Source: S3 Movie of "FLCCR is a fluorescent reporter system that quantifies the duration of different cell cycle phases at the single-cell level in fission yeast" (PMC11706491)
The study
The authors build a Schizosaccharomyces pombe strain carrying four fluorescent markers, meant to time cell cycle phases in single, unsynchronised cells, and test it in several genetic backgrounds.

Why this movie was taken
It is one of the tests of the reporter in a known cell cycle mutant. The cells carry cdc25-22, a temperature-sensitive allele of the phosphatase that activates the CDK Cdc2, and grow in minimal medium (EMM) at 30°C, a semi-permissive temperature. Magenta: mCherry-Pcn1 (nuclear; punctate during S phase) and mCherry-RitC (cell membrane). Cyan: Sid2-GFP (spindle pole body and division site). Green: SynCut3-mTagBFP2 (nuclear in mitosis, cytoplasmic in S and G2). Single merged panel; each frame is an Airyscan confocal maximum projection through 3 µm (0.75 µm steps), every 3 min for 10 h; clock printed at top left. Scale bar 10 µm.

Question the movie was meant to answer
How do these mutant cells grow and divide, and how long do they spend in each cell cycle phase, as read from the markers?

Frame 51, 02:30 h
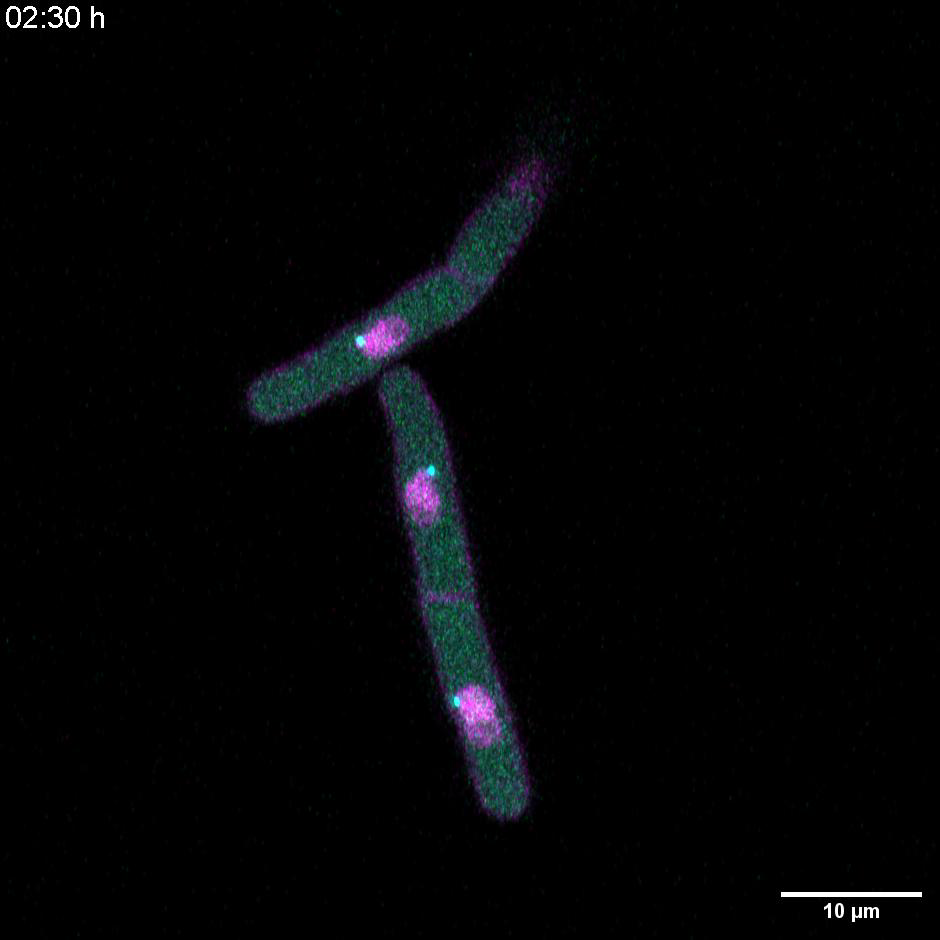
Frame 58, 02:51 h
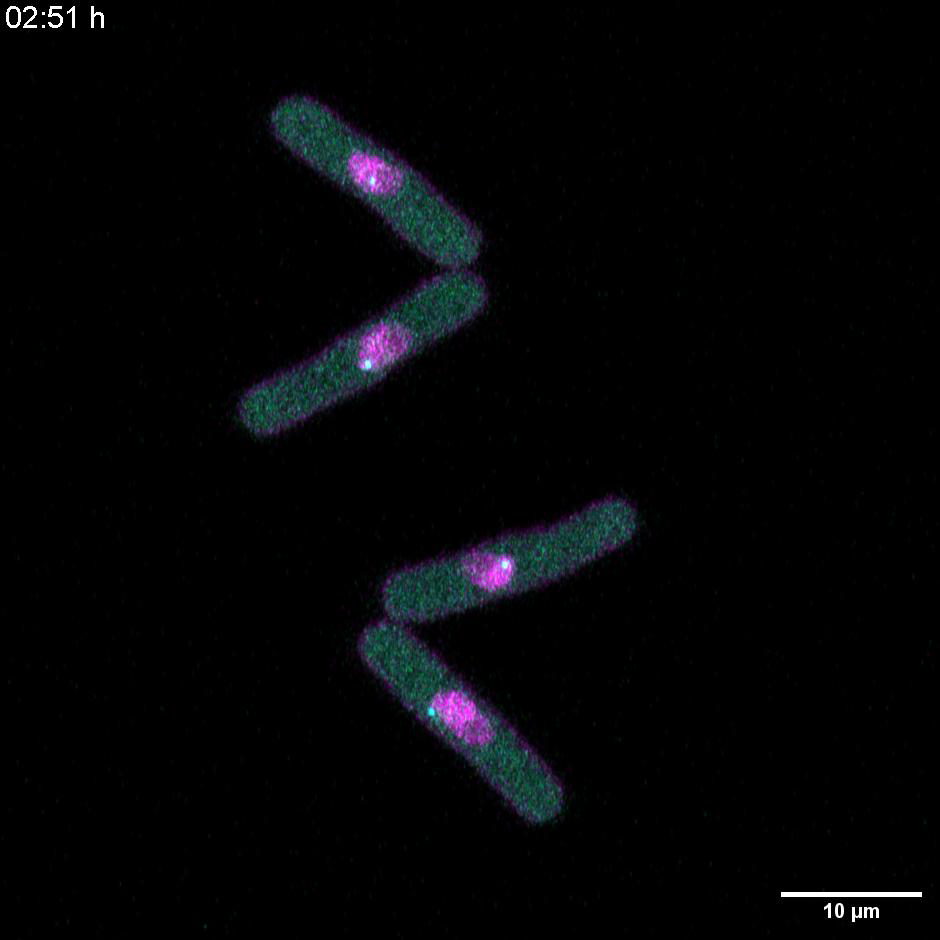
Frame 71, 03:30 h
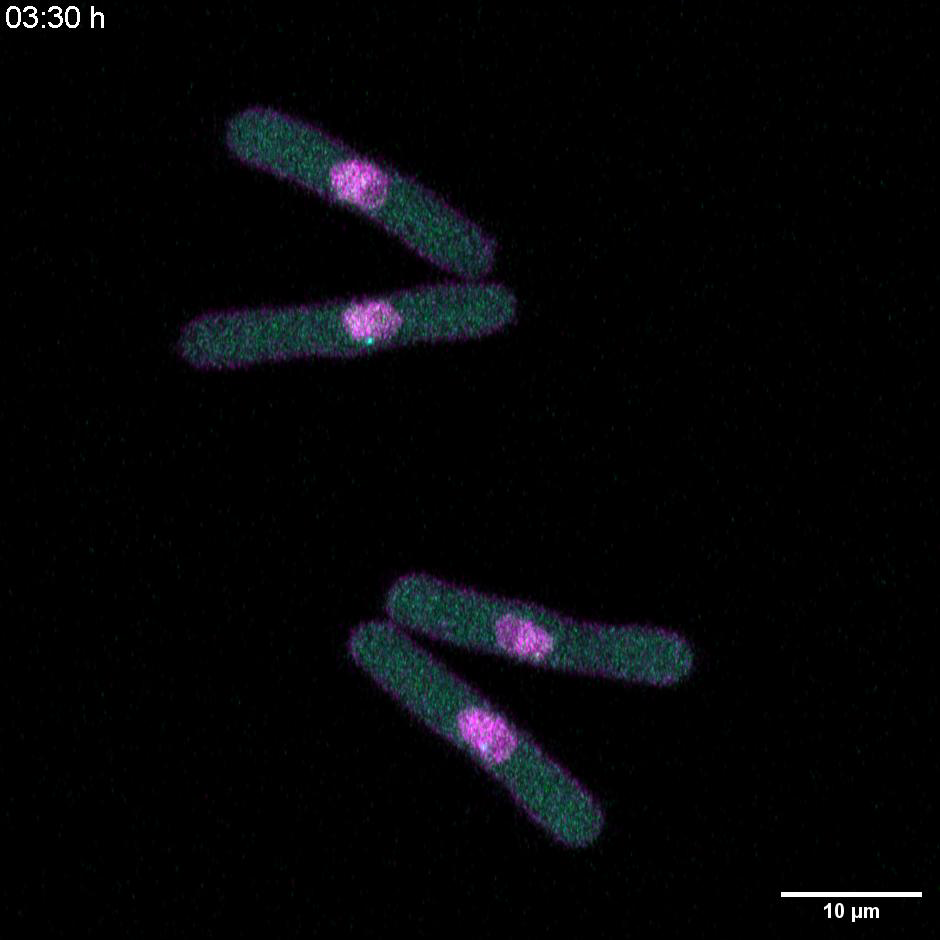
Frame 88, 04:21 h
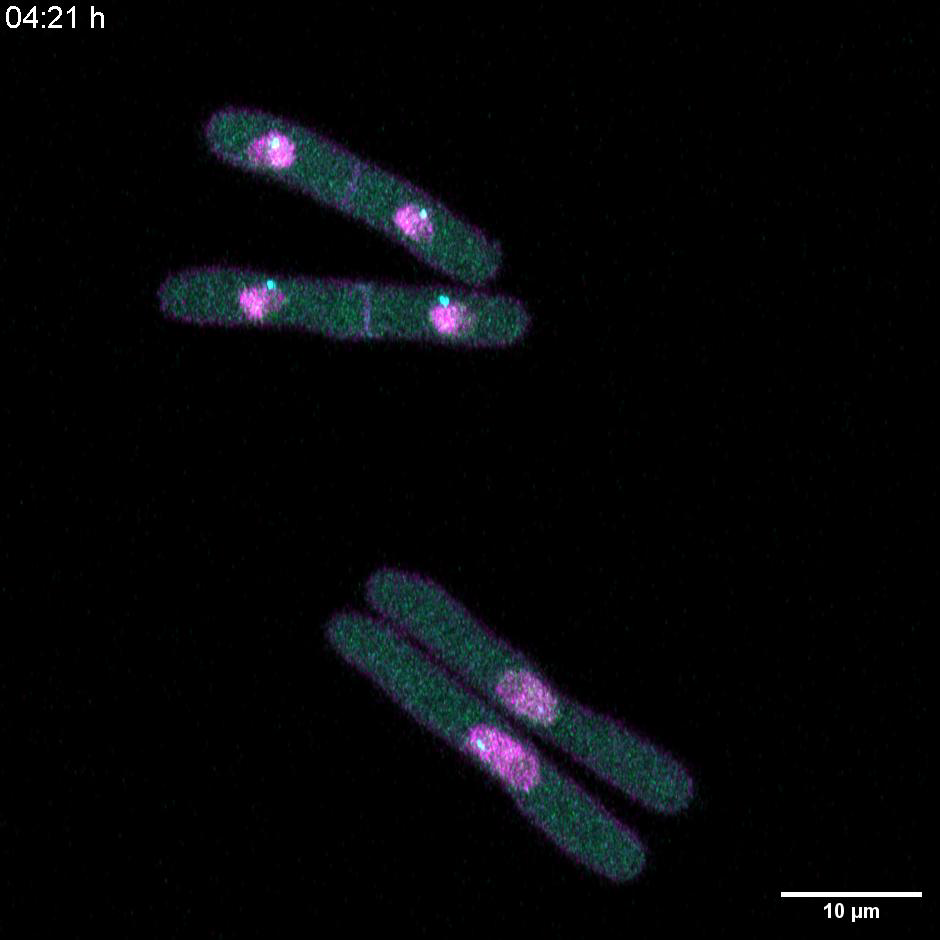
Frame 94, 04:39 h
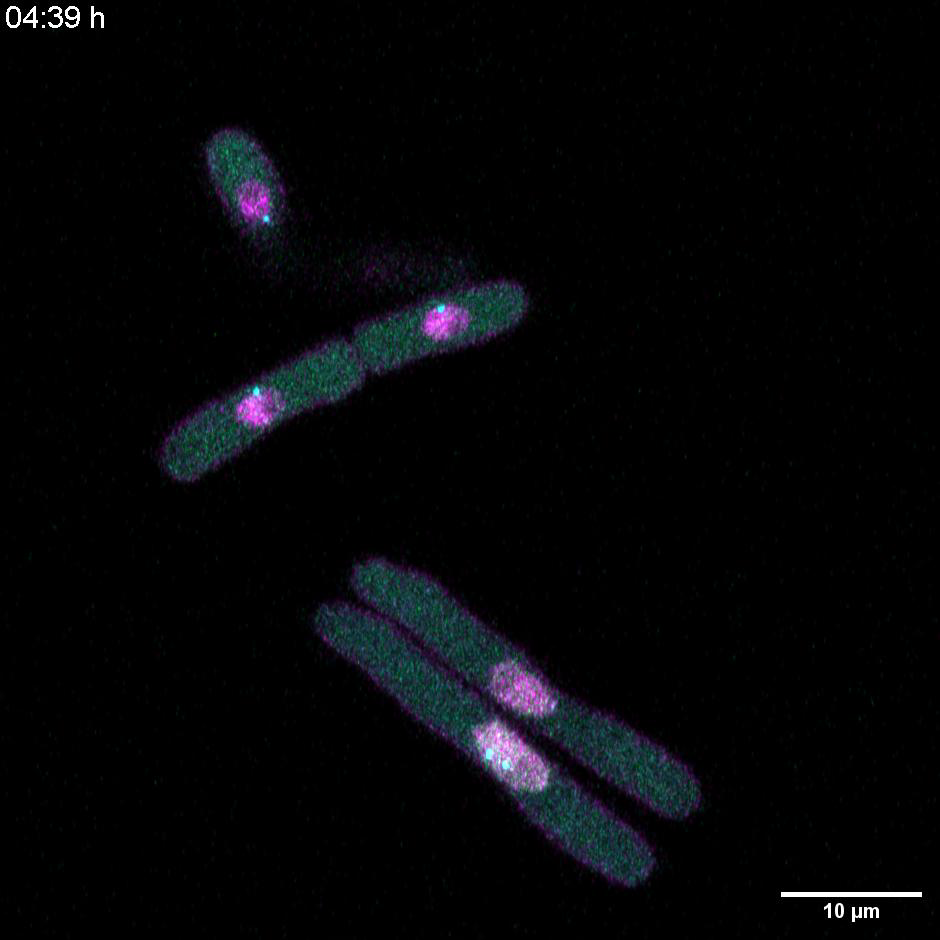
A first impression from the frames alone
Length at mitotic entry seems to alternate between generations: small-dividing mothers give very long daughters, long-dividing mothers give shorter ones. Seen: founders entered near 30 µm. Their upper daughters entered early at about 22 and 25 µm, but three of the four cells from that branch then waited about 4.6–6 h and entered at about 34, over 32 and 49 µm. The lower daughters entered late at about 30 and 34 µm, and their measurable daughters entered only about 2.3–2.6 h later at about 23–24 and 27 µm. Established: a sizer makes short-born cells grow for longer, but it should return them to about the same division length; it should not overshoot to twice the mother's length. Inference: weak Cdc25 may make the entry switch over-correct. A mother that fires early could pass on a poor starting state (Cdc25, Wee1, cyclin or chromatin), giving oscillating cycles. The quantised or alternating cycles known from other Cdc25/Wee1-deficient fission yeast are a possible parallel. The notes call timing variable but do not test mother-daughter order. The sample is tiny, one cell from the upper branch is an exception, and cumulative light stress could lengthen late G2s.

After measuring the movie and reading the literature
Wide spread of division sizes; alternation not shown
In fission yeast with a weakened Cdc25 switch, 15 tracked cells began division at lengths from about 20 to 49 µm, but only 8 of 13 mother-daughter pairs swung from one side of the average to the other, which is too few and too mixed to show alternation.

The decisive test came out against the claim: with four mothers and seven daughters, shuffling mothers among families gives a correlation as negative as the observed -0.43 in 21% of arrangements.

Fission yeast cells normally enter mitosis at a narrow range of lengths. This movie follows two cdc25-22 founders for 10 h. The first reader saw short-dividing mothers giving long daughters and the reverse. The lengths are broadly right: founders entered at about 31-33 µm; one daughter pair at 23 and 26, the other at 30 and 33.5; upper granddaughters at about 44, 21, 34 and 49, and measurable lower ones at 24-26 µm. U1a is an estimate because one tip lies outside the frame.

The order is weak. Of 13 pairs, 8 switch sides of the mean and 5 do not. Short mothers had long daughters in 3 of 6 pairs; long mothers had short daughters in 5 of 7. Pearson r is -0.19, Spearman +0.22, and the bootstrap interval runs from -0.57 to +0.85. The result hangs on single cells: leaving out blurred U1b gives -0.82 in the claimed step, leaving out U1a gives +0.03 overall. A memoryless model gives -0.43 or lower in 16-21% of runs; an adder does so in only 3%, so the movie sits poorly with an adder.

Three facts speak against mother-determined alternation. Sisters from U1 and from U2 differed by 23 and 15 µm, although the other three sister pairs differed by 3.5 µm or less. Nearly equal founders gave one short and one long pair. Two third-generation cells, both cut off before anaphase, entered at about 20 and 22 µm from 24-26 µm mothers. Their short cycles also argue against light stress lengthening all late cycles.

What is seen is breadth: CV about 28% over 15 entries, against about 7% in WT daughters. The source paper tabulates this breadth, 27.89 ± 6.19 µm and 206 ± 66 min, with G2 outliers plotted, but no lineage analysis appears in what I saw, including S2 and S5 Figs.

The best explanation, inferred and not tested here, is noisy entry when Cdc25 is weak, close to the probabilistic model of Patterson et al.. A branch-specific delay remains possible, because the two longest cells share a grandmother. Alternation is neither shown nor excluded; only many more lineages could settle it.

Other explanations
1. Over-correction inherited from the mother, about 6%. For: 8 of 13 pairs switch; r = -0.43 in the claimed step, -0.82 without U1b; birth-length/extension slope -2.7 in six cells, steeper than a perfect sizer's -1. Against: p = 0.21; rho +0.22 over 13 pairs; near-equal founders gave one short and one long pair; only 3 of 6 short mothers had long daughters; the slope rests on six cells and two extremes. Tests needed but impossible here: large lineage sample, tagged Cdc25/Wee1.
2. Branch-specific lasting state (DNA damage, aneuploidy, stress) delaying G2, about 15%. For: long G2 and large elongated nuclei in U1a and U2a; shared grandmother. Against: nuclei also enlarge with cell size; both cells enter mitosis; sister U1b cycled fast. No damage marker, so untested.
3. Cumulative light or culture stress, about 5%. For: the longest cycles end last. Against: L1a, L1b and L2a entered at 07:06-07:39 about 2 h after birth and two third-generation cells at 09:36-10:00 after about 1.5-2 h, so short and long cycles coexist. No low-light movie exists.
4. Tracking or projection artefact as source of the spread, under 5%. U2a is in focus and continuous; U1b, L1a and the G3 mother identity are less certain.
5. Adder: simulated samples reach r <= -0.43 in only about 3%. This goes against an adder, and is the one null model the data sit poorly with; siblings were treated as independent, so it is a guide only.

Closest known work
Nearest: PMC6488275 (opened, passages; Patterson 2019). Same: cdc25-22 at 25 and 30°C in EMM, probabilistic size control, Cdc13 noise linked to size variation at division. Differs: population snapshots and simulations in the passages read; no cdc25-22 mother-daughter order. Left as new after this: only an untested lineage question, no established result.
PMC7888708 (opened, passages; mutants with variable size): WT birth-length/extension slope -0.7 to -0.8, weakened in mga2 and cid12 deletions, CV 16% and 11%. Same: reduced size fidelity. Differs: other mutants, under-correction rather than over-correction.
PMC3977849 (opened, passages; Nobs and Maerkl 2014): normal-born cells divide over a wide range, large-born cells divide sooner, sisters' doubling times correlate with noise growing in long cycles. Differs: no cdc25-22 lineage result in passages read.
PMC8248981 (opened, passages): CDK without tyrosine phosphorylation, entry-size CoV 0.18 against 0.08. Same: wider entry size. Differs: different lesion.
Quantised cycles in wee1/cdc25-deficient cells: a memory only; searches did not return those papers.

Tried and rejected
Automatic segmentation merged touching cells; hand axes with edge refinement used instead. Edge finding failed or was biased at touching tips; hand and edge values usually agree within about 1 µm in isolated cdc25-22 cells; G3a differed (18.5 by hand tips, 21.8 by edge, about 22 from the grid). SynCut3 nucleus/cytoplasm ratios are unreliable in the longest nuclei, so nuclear rise and images were used. Imaging-time explanation rejected by late short cycles. Leave-one-out, family permutation, bootstrap and memoryless/adder models were run. Other movies carry no cdc25-22 and were not opened beyond WT.

